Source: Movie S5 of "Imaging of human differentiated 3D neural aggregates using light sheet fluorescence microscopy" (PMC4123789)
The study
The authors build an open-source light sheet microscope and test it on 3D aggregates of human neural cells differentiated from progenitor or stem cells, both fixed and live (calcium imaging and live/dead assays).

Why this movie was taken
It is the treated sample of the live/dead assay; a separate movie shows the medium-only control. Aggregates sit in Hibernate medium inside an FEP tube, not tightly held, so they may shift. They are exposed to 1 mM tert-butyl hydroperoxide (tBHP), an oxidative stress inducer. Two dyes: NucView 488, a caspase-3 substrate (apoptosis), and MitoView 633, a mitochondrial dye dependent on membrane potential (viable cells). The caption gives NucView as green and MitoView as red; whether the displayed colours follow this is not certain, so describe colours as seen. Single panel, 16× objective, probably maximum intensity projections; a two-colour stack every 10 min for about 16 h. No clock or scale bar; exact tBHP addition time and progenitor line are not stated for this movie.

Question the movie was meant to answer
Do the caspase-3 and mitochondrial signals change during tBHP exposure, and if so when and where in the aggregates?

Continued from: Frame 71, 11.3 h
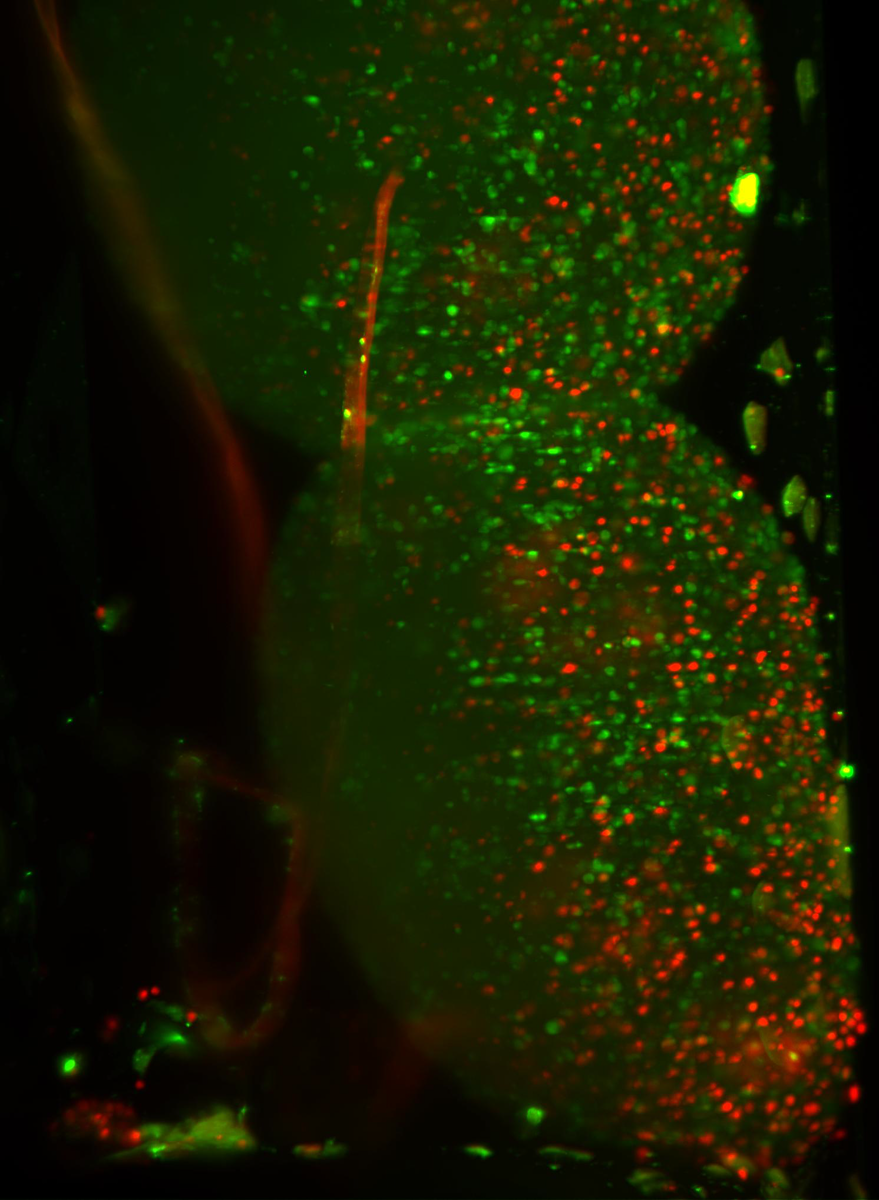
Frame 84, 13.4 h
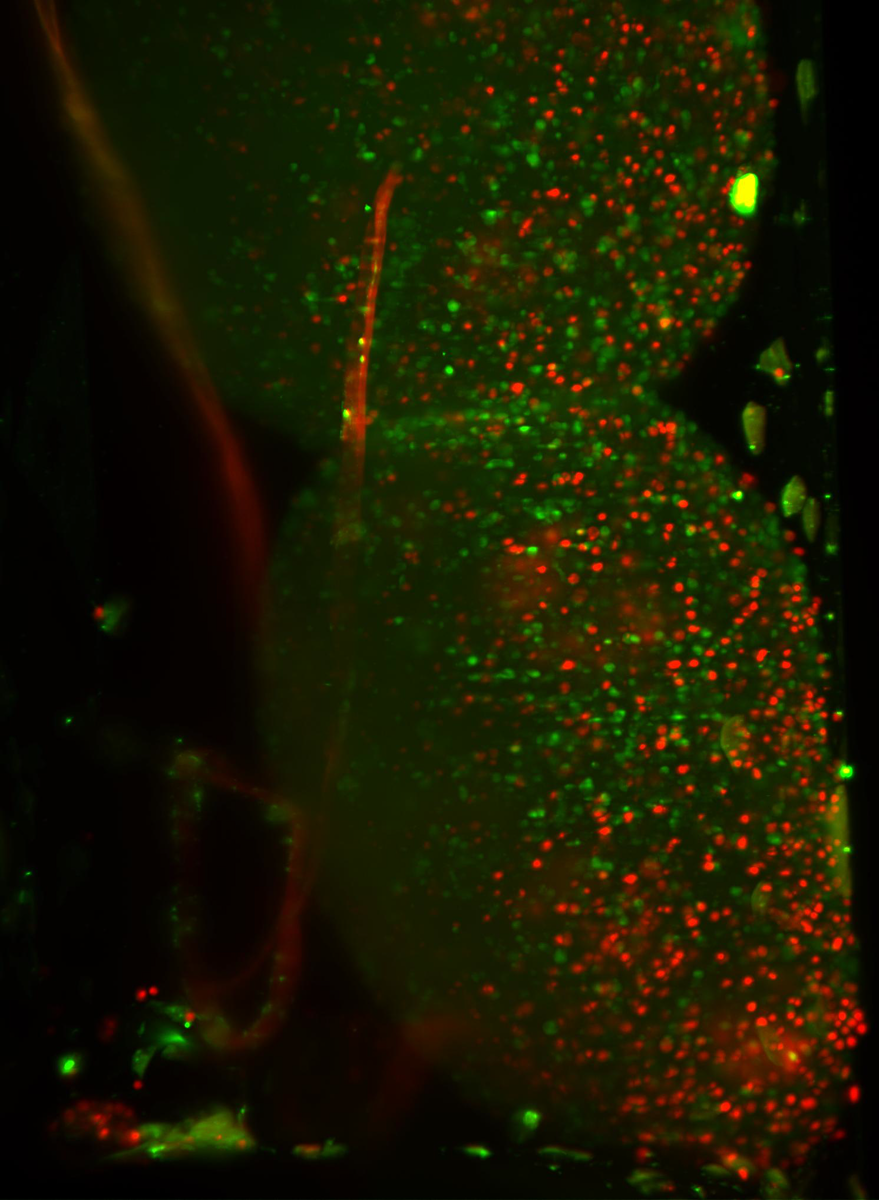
With the view now steady, the neural cells can be compared directly again, and green falls while red recruitment continues. Cells at the junction and across both aggregates lose about 15 to 19% of their green, while the debris outside loses only a few percent. If green is MitoView, the cells still polarised after the shift are probably now failing too, though bleaching could add to this. One small bright cell just above the junction barely fades, while another higher in the upper aggregate loses about a fifth, so the loss remains unequal.

About 50 red spots appear among previously unmarked cells, divided roughly equally between the two aggregates. If red is NucView, caspase-3 activation is probably still recruiting cells one by one, without a sharp wave. Existing spots brighten little overall. A jump near 12.6 h is shared by the fibre and debris, so it is mostly optical.

An orange cell near the notch, the one noted at 7.1 h, is still orange. Such persistence favours two overlapping cells over a brief caspase-active, still-polarised state. The upper aggregate stretches by a further 1 to 2%, so swelling or slow rotation has not stopped. The borders and contact hold, so dying cells are largely retained.

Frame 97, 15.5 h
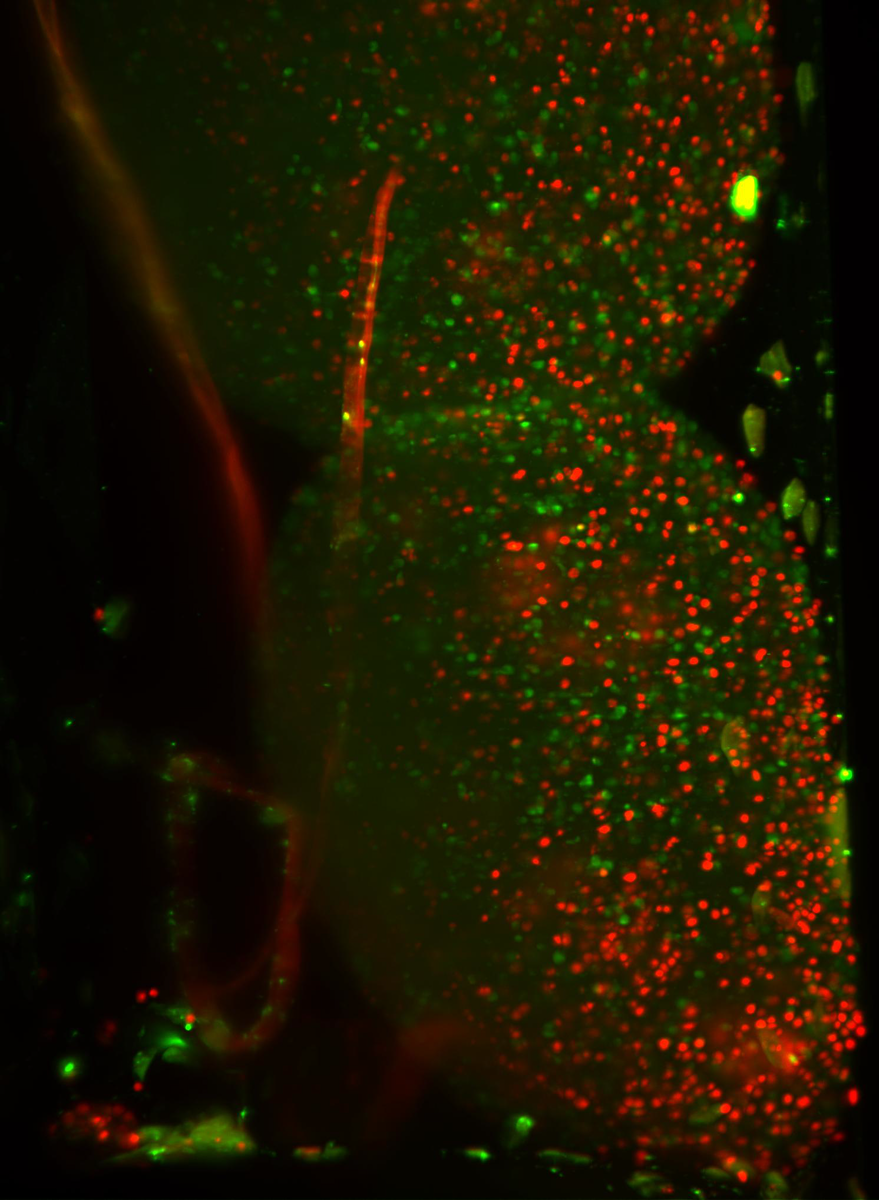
The neural cells are still moving toward death as the recording nears its end, with more now carrying the red signal. Nearly 70 red spots appear among previously unmarked or faint cells in both aggregates, at a fairly steady rate through these two hours. If red is NucView, caspase-3 is probably still recruiting cells one by one. Existing spots also brighten, but partly through a jump near 14.7 h that the fibre, blurred tissue and debris share, so only some of that gain can be dye accumulating on DNA.

Green fades further at the junction, and the small bright cell just above it, which had barely changed, now dims by about a third. If green is MitoView, even this resistant cell is probably losing mitochondrial potential, though others remain green. The orange cell near the notch persists, still favouring overlap.

Both aggregates stay in contact with smooth borders, so death proceeds without visible disintegration. The sequence fits gradual, uneven oxidative injury. In this study's medium-only movie, by comparison, red spots dim and become fewer, so tBHP is a likelier cause of the red rise than dye build-up or culture stress. Green does fall there too, more slowly, so some of the late green loss may be bleaching or culture decline.

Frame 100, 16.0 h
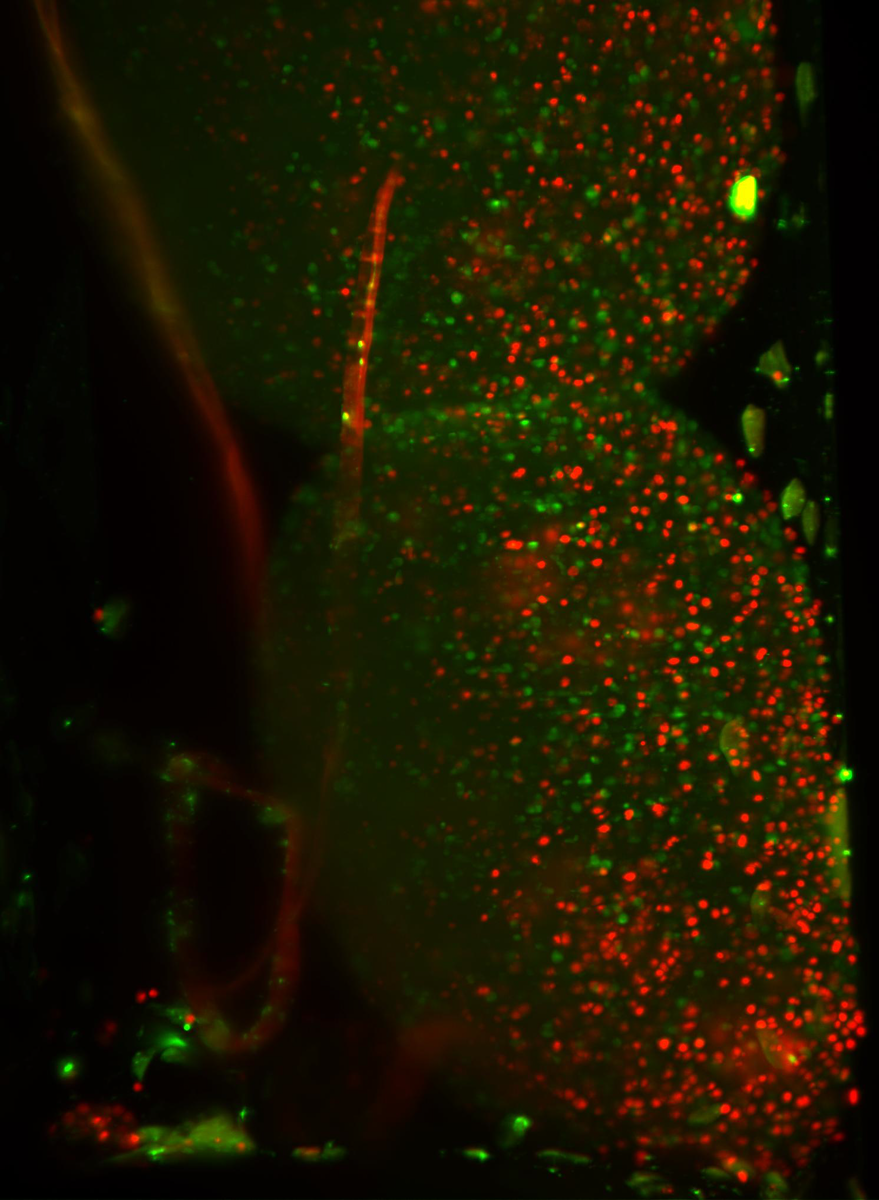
The neural cells barely change over this last half hour. The same red cells persist on both sides of the junction, the green cells among them dim at most slightly, and no new group turns red. If red is NucView and green MitoView, caspase-3 activation and mitochondrial failure are still slow, cell-by-cell processes, with no final synchronous collapse.

The recording therefore ends with a mixed population. Red cells are dense along the well-resolved flanks, while scattered green cells, including many along the junction, probably keep some mitochondrial potential. The apparent scarcity of red on the opposite side may only reflect poor light penetration, so it does not show that those cells are protected. Red cells stay packed within smooth borders. Dead cells are probably held by neighbours and matrix, since little active clearance is visible.

Over 16 h, green fell from early on, steeply at first, while red stayed level for about 5 h, rose clearly by 7.1 h and recruited cells faster after about 8.2 h. The aggregates swelled meanwhile. The dye assignment remains an inference.

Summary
Neural cells hold off oxidative stress with glutathione and other antioxidants. When tBHP overwhelms these, mitochondria can lose their potential and release cytochrome c, which activates caspase-3. Falling MitoView and rising NucView would report those two steps.

At 0 h most resolved cells in both aggregates were green and a minority carried red spots. Green fell within the first hour, reached about 60% by 3.2 h and nearly levelled off between 7.1 and 9.2 h, with neighbouring cells fading unequally. Red stayed level for about 5 h, then gained new cells by 7.1 h and more quickly after about 8.2 h. A brightness jump near 8.4 h, shared by debris, was mostly optical. Both aggregates swelled by roughly 3 to 7% in length and width by 9.7 h. Near 10 h the upper aggregate slipped and the view changed, breaking quantitative comparison, but both trends resumed. At 16.0 h red cells were dense along the well-resolved flanks, among scattered green survivors, and the aggregates were still intact and touching.

If green is MitoView and red NucView, which is my inference and opposite to the caption, mitochondrial decline preceded gradual, cell-by-cell caspase activation by several hours.

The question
Largely, yes. Both signals change: green declines from the first hour, and red recruits cells from between 5.0 and 7.1 h until the end, roughly doubling the visible spots. Red gains occur across the well-resolved parts of both aggregates. Green falls throughout, with no clear surface-to-core order. The far side is poorly resolved, so sparse red there does not show survival.

The medium-only movie supports an effect of tBHP. There, green falls only about a tenth over as many time points as the first 3.2 h here, and about half overall, while red spots dim and become fewer. Late green loss may therefore be partly bleaching or culture decline, but the red rise is not reproduced. That control is a single, different aggregate with an uncertain frame interval. The dye assignment, the addition time and the optical jumps in red still limit the conclusion.

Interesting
Many cells appear to lose green without turning red by 16.0 h. If the inferred dye assignment holds, some may die without caspase-3, or caspase may lag behind. Confidence is low to moderate, because bleaching could mimic this. Single-cell tracking with a membrane-impermeant death dye, with and without a caspase inhibitor, would test it.

The treated aggregates swell while the medium-only aggregate contracts by about 8% in length and width. Sustained swelling is associated with necrosis and shrinkage with apoptosis (PMC10576435), so many cells may be losing volume control alongside the caspase-positive minority. Confidence is moderate for the expansion, since rotation could add to it, and low for the cause. Volume imaging of single cells, with a membrane-leak dye, would test it.

Red cells stay compact and in place for hours, with little visible shedding or clearance. The tissue may lack efficient phagocytes, or stress may disable engulfment. Confidence is moderate for retention and low for the cause. Staining for phagocytic glia, or adding microglia, would test it.

